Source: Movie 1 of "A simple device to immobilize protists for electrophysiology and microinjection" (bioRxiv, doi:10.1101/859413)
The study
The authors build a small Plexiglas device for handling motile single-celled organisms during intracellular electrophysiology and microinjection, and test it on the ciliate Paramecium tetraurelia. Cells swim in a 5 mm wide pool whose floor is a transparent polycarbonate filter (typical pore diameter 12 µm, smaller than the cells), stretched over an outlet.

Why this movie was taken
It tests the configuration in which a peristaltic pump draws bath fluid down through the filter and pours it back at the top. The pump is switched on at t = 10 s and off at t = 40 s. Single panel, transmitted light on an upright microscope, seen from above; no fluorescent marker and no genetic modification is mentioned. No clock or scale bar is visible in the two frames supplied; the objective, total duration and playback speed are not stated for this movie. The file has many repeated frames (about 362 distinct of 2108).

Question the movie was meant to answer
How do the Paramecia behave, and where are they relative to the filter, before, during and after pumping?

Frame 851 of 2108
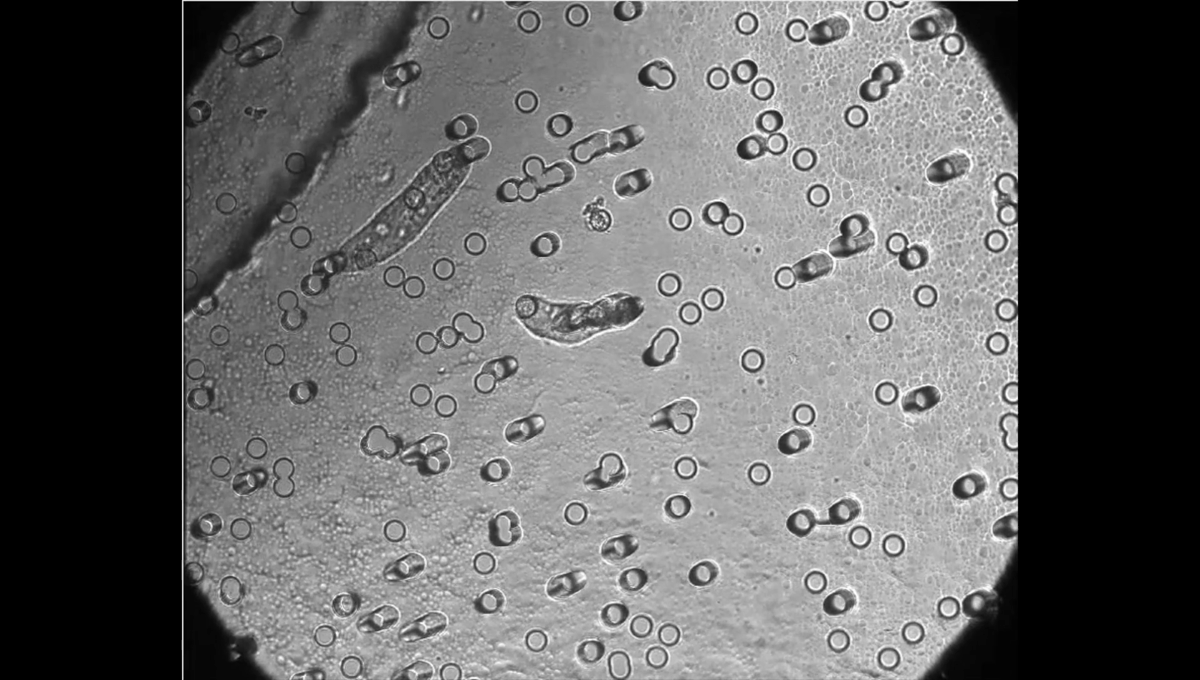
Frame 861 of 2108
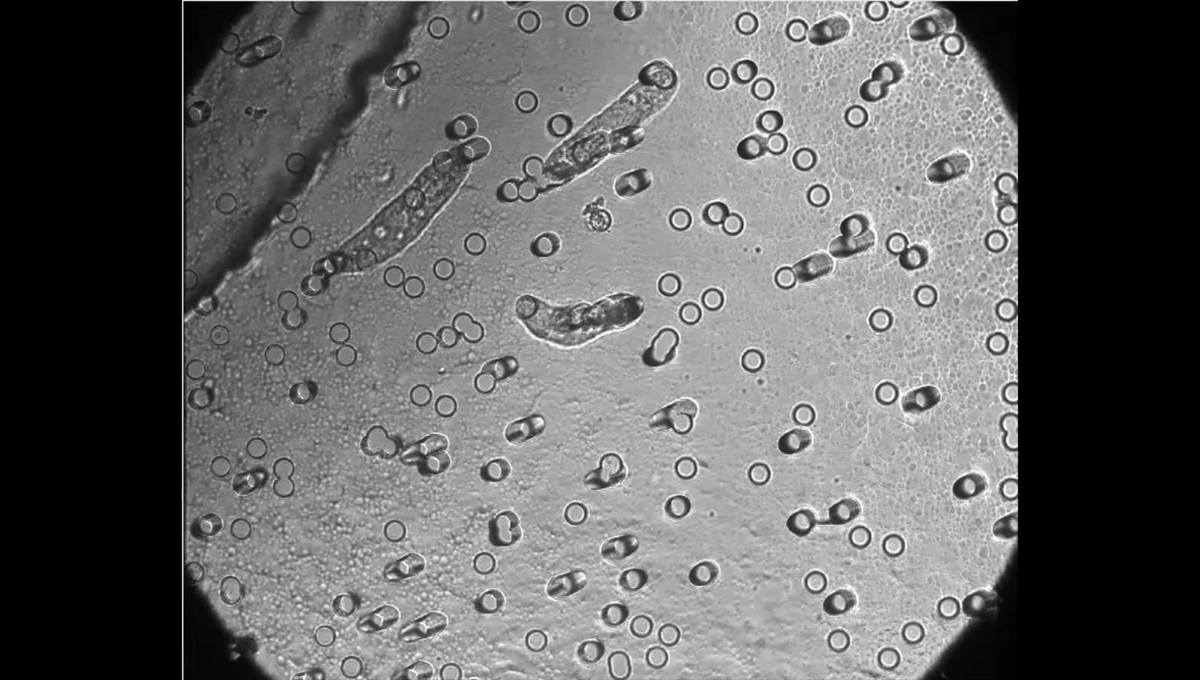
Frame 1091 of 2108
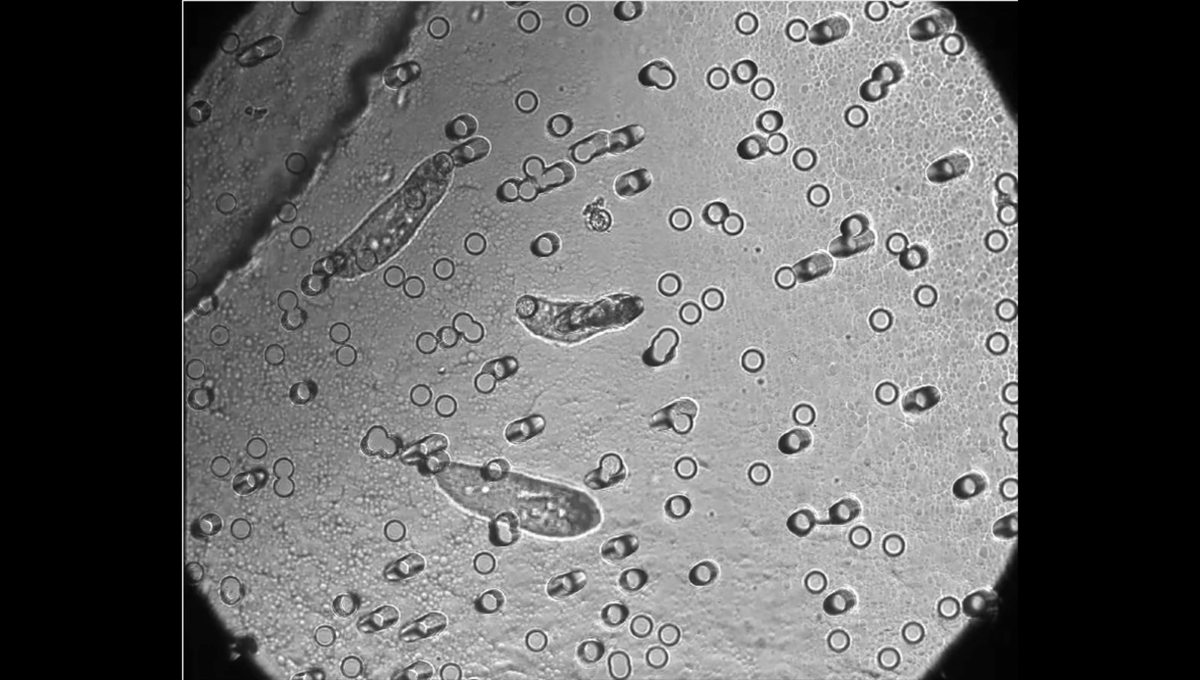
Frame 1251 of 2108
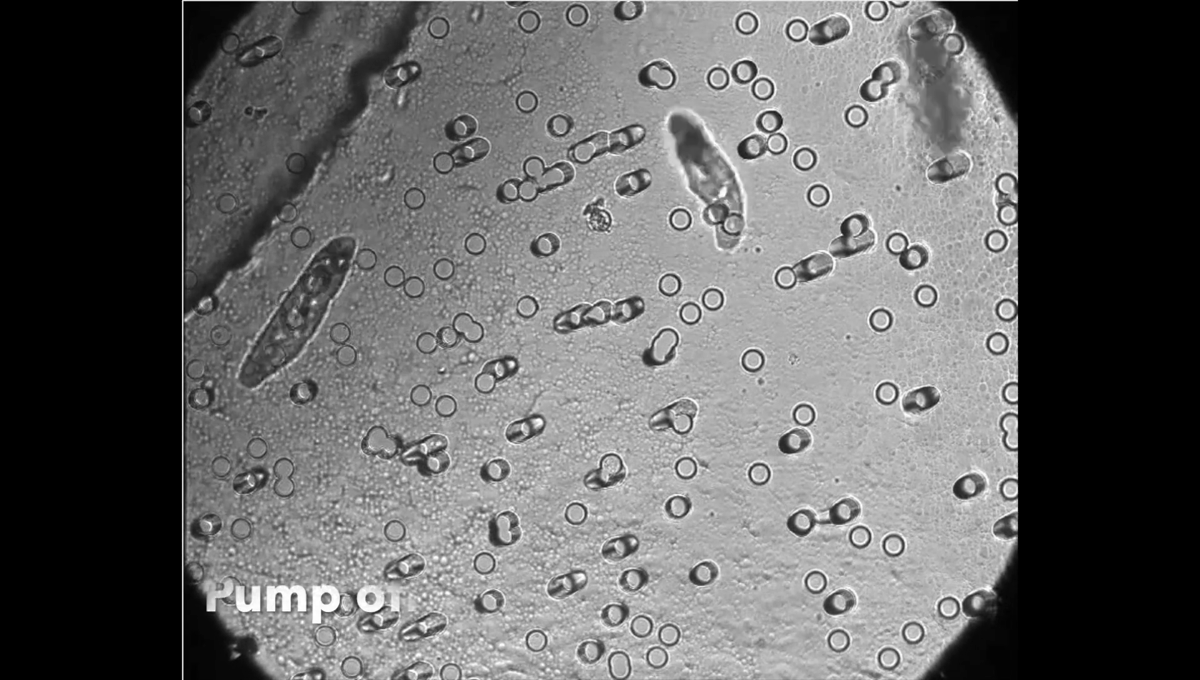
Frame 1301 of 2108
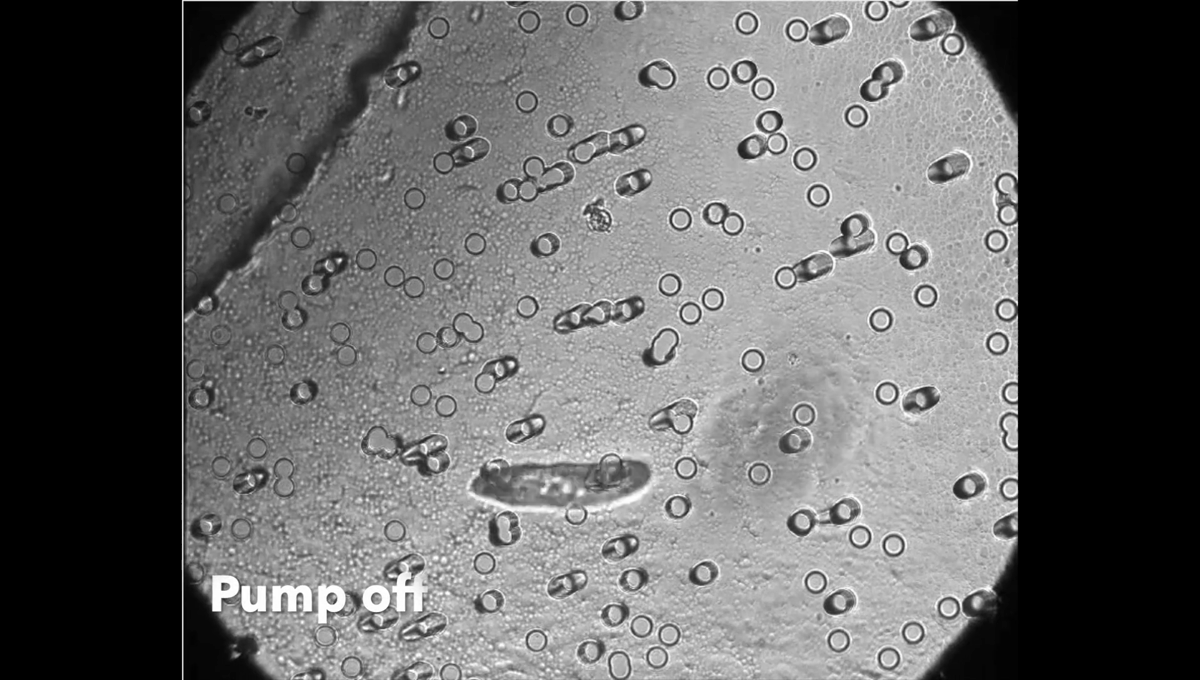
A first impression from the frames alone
Pore-sized granular disc at the anchored tip, then a round knob at release: possible reversible aspiration of the cell end. Seen: while the cell is held, the pore under its paler end contains granular texture, whereas the bare pore is smooth inside. At frame 1238, as flow ends, that tip looks like a rounded, pore-sized knob on a narrower neck, slightly displaced from the pore. By 1251 the cell has left and no knob is obvious. Inference: suction may have drawn a short tongue of cortex into the pore, as in micropipette aspiration, and it then recovered in under about half a second. The notes describe bending and shortening but not a local tip deformation. Alternative: granular cytoplasm simply overlies the pore rim, and the knob is the pore seen through the tip.

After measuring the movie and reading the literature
Speckled disc probably a pore under cell
In one Paramecium held by suction, a speckled disc and a brief knob at one end are probably the filter hole seen through the cell plus a one-sided bend as it pulls free, but this movie cannot show whether a plug of cell was sucked into the hole.

What cannot be tested comes first: this is one cell, one pore and one release, filmed from above in transmitted light, so the depth of the tip in the pore is unknown.

While the pump runs, a Paramecium lies bent over the filter with its pale end on one round pore and the other end on a chain of merged pores. The first reader saw a granular disc in the round pore and, just at release, a pore-sized knob, and asked whether suction had drawn a tongue of cell into the hole.

The disc is there. Lumen SD is 23.8 covered and 5.7 bare. It is not clearly special: other covered pores give 19.0, cytoplasm over no pore 17.4, bare pores 6.2, with overlapping ranges for the covered classes. Moving cells also show speckle inside pores they cross. Against this, the held pore exceeds every comparison median, and pores covered after pump off, the cleanest no-suction control, give only 15.6 (5.7-28.7; n=29). Texture therefore neither proves nor excludes a plug.

The knob is weaker. The ring stays on the pore in 20 of 21 sampled frames; the exception, by 3 px, is the knob frame 1237 itself, where the dark cell margin lies beside the rim. There the outline is notched on one side only, and width rises steadily from the tip with no neck. The far end leaves the merged pores at 1225-1233, the body swings while the tip is still over its pore, and by 1241 the tip is free. The order is seen; mechanical pinning is inferred.

One correction favours aspiration. The cell can apparently be followed after release, and its end is narrow and blunt from 1241 to about 1261, so 'gone by 1251' is not right. But the same end was already tapered on arrival. Widths overlap at 10 px and lean narrower after release at 20 px, with arrival values contaminated by neighbouring pores. A stub is neither shown nor excluded.

In Movie 2, the one held cell examined at release leaves with a smooth rounded end. Movies 3-6, only sampled, show no clean release.

The paper says one or several holes constrain the cells and that they swim off at once; it does not mention local aspiration in text, figures or legends. The nearest paper opened, PMC9946239, uses the same device and, in the passages returned, says nothing of tip deformation.

Verdict: optical overlay plus ordinary bending at release (about 0.6); shallow aspiration remains possible (about 0.3) and needs focus through the pore or a membrane stain.

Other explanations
1. Shallow aspiration of cortex into the pore, recoiling on release (about 0.3). FOR: suction acts through the pore; held lumen texture is on the high side; tip still over its pore while the body swung; narrow blunt end after release. AGAINST: no depth information, no neck, no clean difference from the arrival shape, no knob in the one Movie 2 release.
2. The narrow end after release is the natural tapered end at another roll angle. FOR: the same pale end is tapered on arrival at 613-617; widths at 10 px overlap. AGAINST: widths at 20 px lean narrower after release. Compatible with the best explanation.
3. Encoding or blended-frame artefact at 1237. AGAINST: neighbouring kept frames differ and show consistent motion. Unlikely (<0.05).

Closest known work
Nearest opened paper: PMC9946239 (read by keyword), same group and same 12 µm filter device holding Paramecium by suction; the passages returned describe no local tip deformation. Left over as possibly new: only the untested idea of local, reversible aspiration. Not opened, abstract openings only: PMC4541324 (Paramecium buckles its body in narrow channels; whole-body bending, not a pore), PMC11018760 (Stentor trapped by compression), PMC4786038 (numerical deformation of a ciliate with an elastic membrane), PMC6413237 (micropipette aspiration device for single cells). No paper on aspiration of Paramecium cortex was found, in a search limited to PMC titles and abstracts.

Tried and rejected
Ring tracking as a sign of a moving knob: 1 of 21 fits shifted (3 px, at 1237), attributed to the cell margin but not tested further. Lumen texture as a sign of a plug: not specific, because off-pore cytoplasm and other covered pores overlap, although the held pore is on the high side and pores covered after pump off are lower (15.6). First isolated-pore selection too strict (6 pores) and the script failed; relaxed in a check. There the automatic coverage test kept only 5 frames of the held pore (median 20.8), so it was measured directly. Width profiles before and after trapping: inconclusive because pores and halos contaminate the mask. Lumen texture in other movies was judged by eye only.

